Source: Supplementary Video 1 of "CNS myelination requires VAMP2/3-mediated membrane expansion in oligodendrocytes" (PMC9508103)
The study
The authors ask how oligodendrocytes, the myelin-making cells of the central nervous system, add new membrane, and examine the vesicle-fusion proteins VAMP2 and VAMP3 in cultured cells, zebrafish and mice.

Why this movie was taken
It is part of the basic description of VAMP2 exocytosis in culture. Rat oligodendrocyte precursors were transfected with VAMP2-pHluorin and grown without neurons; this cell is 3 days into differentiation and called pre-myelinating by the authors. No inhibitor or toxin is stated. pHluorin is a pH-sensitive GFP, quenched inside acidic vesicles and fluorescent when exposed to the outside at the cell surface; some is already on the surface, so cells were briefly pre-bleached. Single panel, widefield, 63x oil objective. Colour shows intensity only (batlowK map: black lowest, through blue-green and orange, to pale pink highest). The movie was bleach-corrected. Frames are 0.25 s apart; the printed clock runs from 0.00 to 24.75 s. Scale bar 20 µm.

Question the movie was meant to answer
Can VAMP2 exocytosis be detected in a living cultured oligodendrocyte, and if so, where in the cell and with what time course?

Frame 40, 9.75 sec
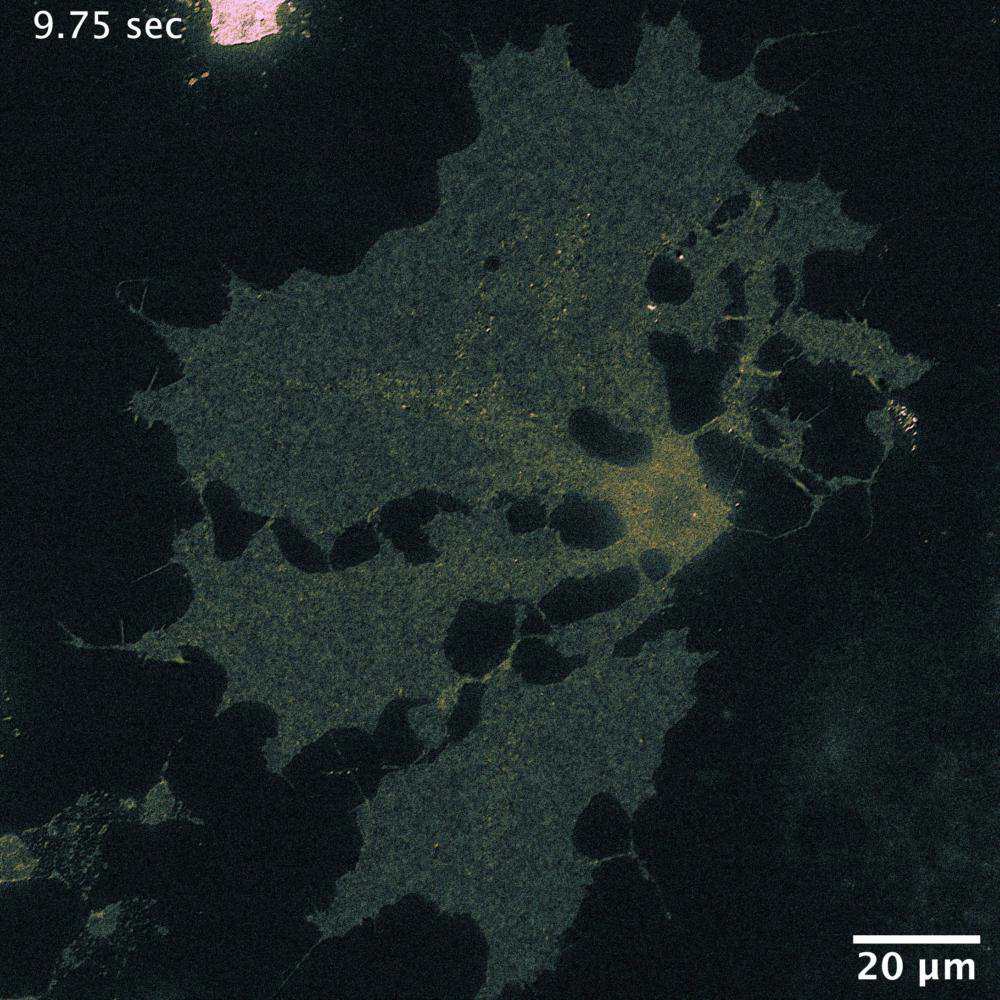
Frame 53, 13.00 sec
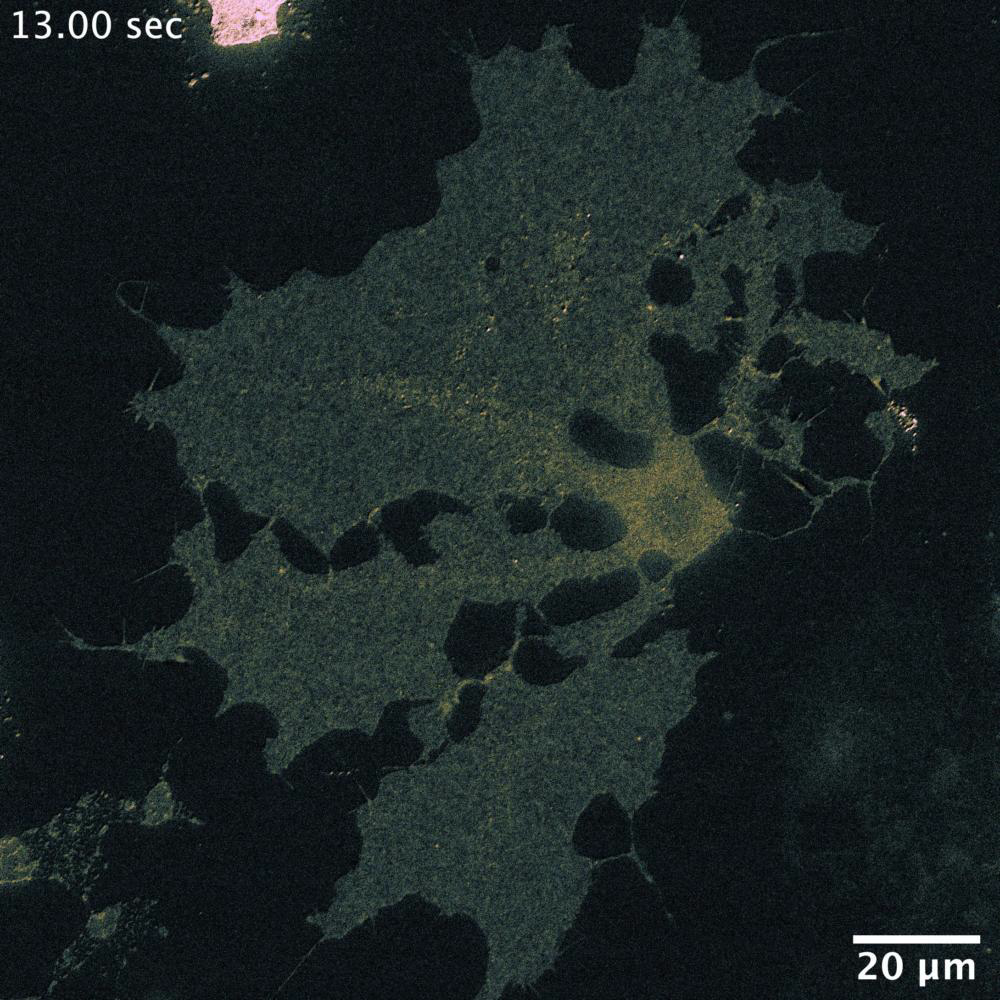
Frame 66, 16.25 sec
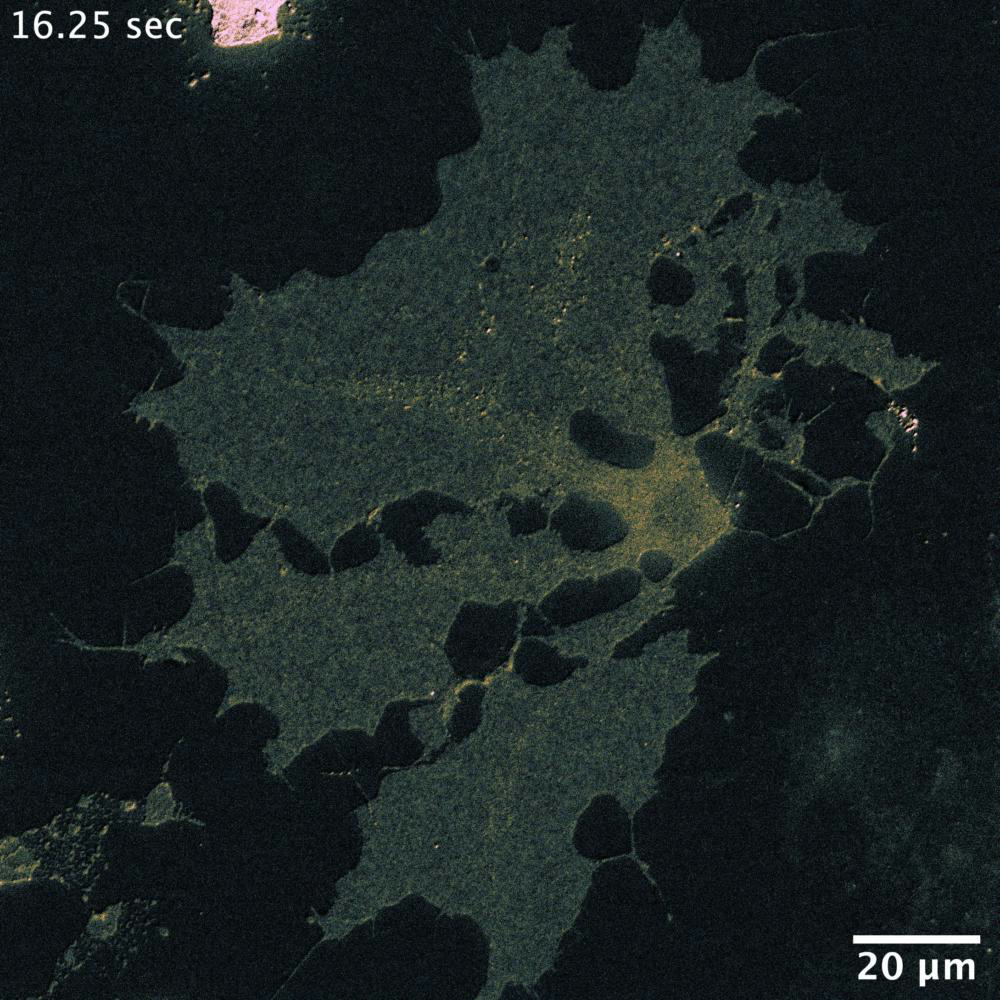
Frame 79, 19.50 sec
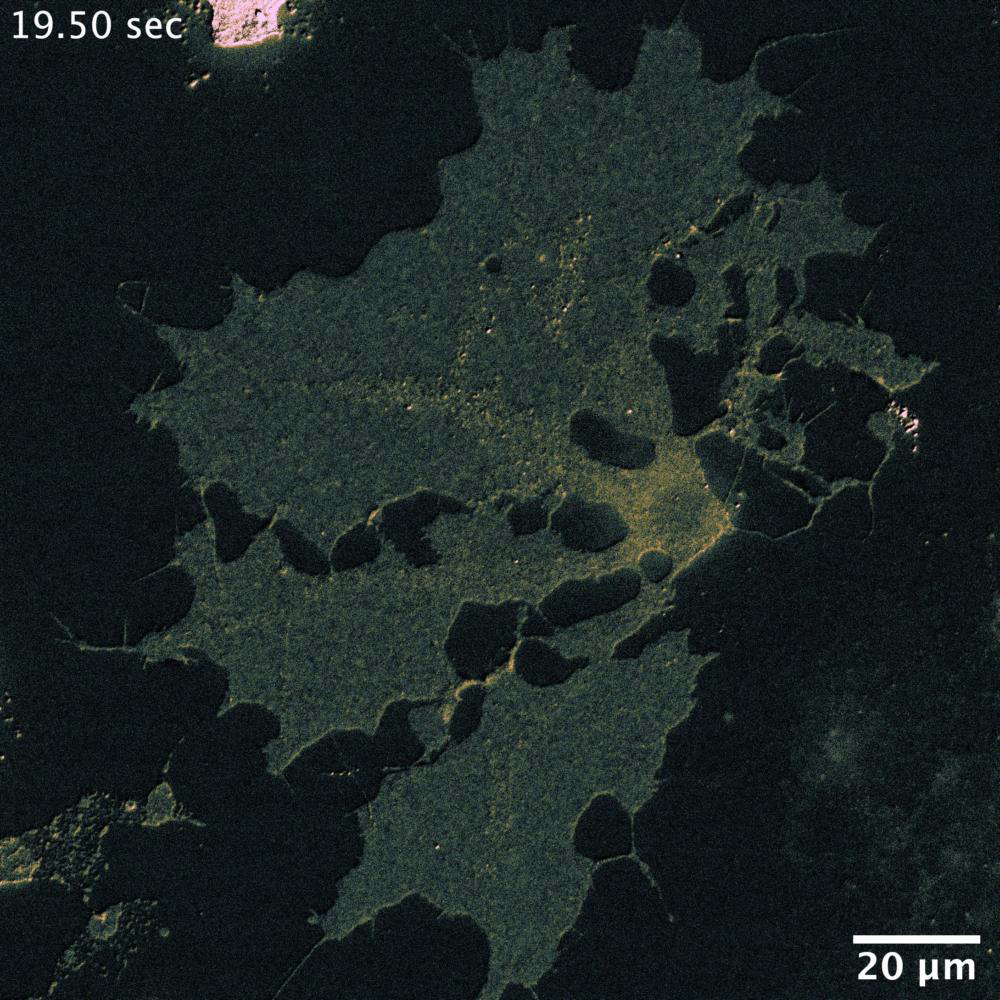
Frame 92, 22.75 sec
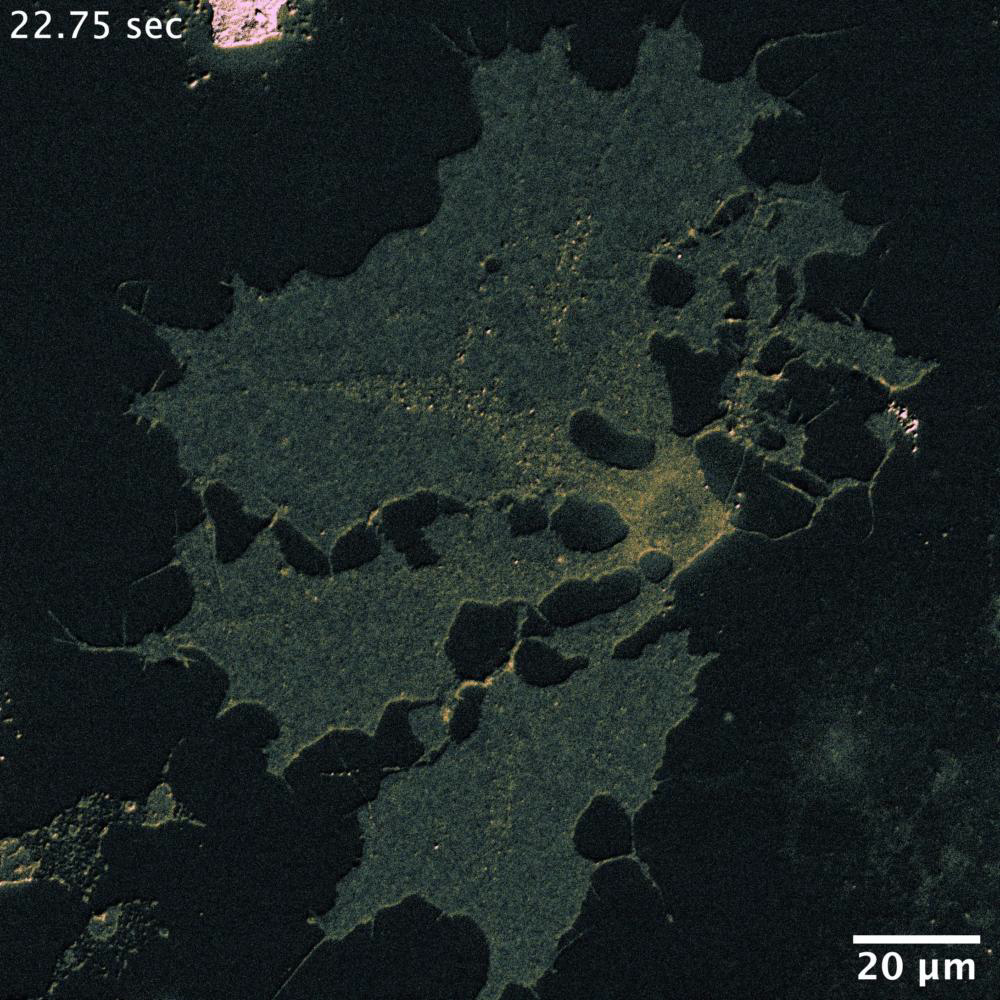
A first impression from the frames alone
Some VAMP2 events hold at one site and then vanish in one or two frames. From the notes' frame-by-frame reading, both VAMP2-pHluorin spots rise within 0.25 s, decline slowly in place for about two seconds, then drop to background within about half a second. The contact sheets show the elongated-gap spot at 18.25-19.75 s and not at 20.50 s. Free diffusion out of an open site would give a smooth decay. A plateau with a sudden end suggests a discrete second step: pore dilation with release, scission with fast reacidification, or departure from the focal plane. Inference: VAMP2 vesicles may be trapped in a half-fused state whose end is a separate, possibly regulated, event. Two examples only.

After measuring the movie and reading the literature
Two fusing vesicles hold, then let go
In one cultured oligodendrocyte, 2 of 30 bright vesicle-fusion flashes stay at one spot for about two seconds and then fade within about a second, a delayed pattern already described in neurons.

When a VAMP2-pHluorin vesicle opens to the outside, the reporter lights up. If the vesicle flattens freely into the membrane, the spot should fade smoothly. The first reader noticed two spots that instead lingered and then went out.

What decides the mechanism cannot be tested here: there is no pH switch, second marker, bafilomycin or raw trace, and only two clean events.

Those two are there. The tip spot starts at frame 55 and the spot beside the elongated gap at frame 73, each in one frame and without moving. The display clips bright centres, which can make a decay look flat, so I measured the unclipped flanks. They show a slow 29-32% decline over about 1.75 s, then a loss about ten times faster; a hold-then-drop model clearly beats one exponential. Simulated exponentials of similar brightness almost never imitate this. Neighbours stay steady, so it is not a focus step. The ending was overstated: a quarter to a third of the core signal remains after the two-frame fall and fades over 0.75-1 s.

The pattern is uncommon: 2 of 30 bright onsets, in one cell. Two more passed the automatic rule, but they are spots that move or were already there. Most others were brief or gradual.

A faster second phase is therefore seen in two events. Its cause is untested. I looked for light spreading outwards at the drop. The surrounding ring does rise in both, but noise gives that with frequency 0.14 and 0.03, and an unrelated wandering spot shows the same rise. Delayed full fusion and delayed kiss-and-run are about equally open; a retained patch or one vesicle sinking are less likely but not excluded. Nothing shows regulation or a half-fused state. No clear repeat was found in zebrafish Video 2.

The source paper fits exponentials and sorts events into full fusion and kiss-and-run; Fig. 2, Supplementary Fig. 5 and the Methods show no delayed class, though Fig. 2d shows persistent zebrafish puncta. The pattern is known: VAMP2-pHluorin plateaus before full fusion or kiss-and-run were described in developing neurons, with the same idea of a captured open pore. The pHusion toolkit fits every event as plateau plus decay and was used on oligodendrocytes, but the passage read gives only frequencies there.

This is a sound but small observation with an expected explanation: a probable oligodendrocyte case of delayed fusion. Its use is a caution that single-exponential half-lives may misdescribe an occasional event.

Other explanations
1. Delayed kiss-and-run (closure and reacidification): about 30%, inside the 65%. For: fast final loss. Not excluded by the ring test.
2. Several vesicles, or a retained surface patch that disperses or is endocytosed: about 18%. For: slow early loss and a residue after the drop. Needs a second marker.
3. One vesicle leaves the focal plane: about 7%. For: this cell does contain bright spots that move. Against: neighbours are steady and these two do not move sideways.
4. Clipped single exponential: about 5%. For: centres are clipped. Against: flank fits and the clipping simulation.
5. Processing (bleach correction; what looks like partial subtraction of a time average): under 5%. It would not switch one spot within two frames.

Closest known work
Nearest: PMC7427632 (opened; review 2020). In developing cortical neurons a subset of VAMP2-pHluorin events plateaus after pore opening, then ends as full fusion (FVFd) or kiss-and-run (KNRd), read as a captured open pore. Same reporter, shape and idea. Left as new: two examples in an oligodendrocyte. Its primary paper was not opened.
PMC11190432 (opened; pHusion 2024): fits every event with plateau then decay and plots plateau lengths for neurons; includes VAMP3 events in mature oligodendrocytes, but that passage gives only frequencies.
PMC4217495 (opened): persistent receptor-insertion events in neurons; plateau then fast decay in bafilomycin, a single slow decay without it. Different cargo and cell.
PMC9508103 (source, opened): same movie, no delayed class.

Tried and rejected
Peak-pixel traces: clipped. Single exponential, linear and a crude spreading-spot model: lose to hold-then-drop for both events. Focus step: neighbours steady. Extra held candidates at (y404,x465) and (y253,x681), which I first listed as possibly held: moving or permanent spots. Ring rise as proof of full fusion: an unrelated wandering spot does the same, and (y404,x465) does not. Zebrafish on/off objects: arrowheads. The first model-fit script stopped part-way on an error; the later count covers all bright onsets from frame 9 that passed the amplitude cut.

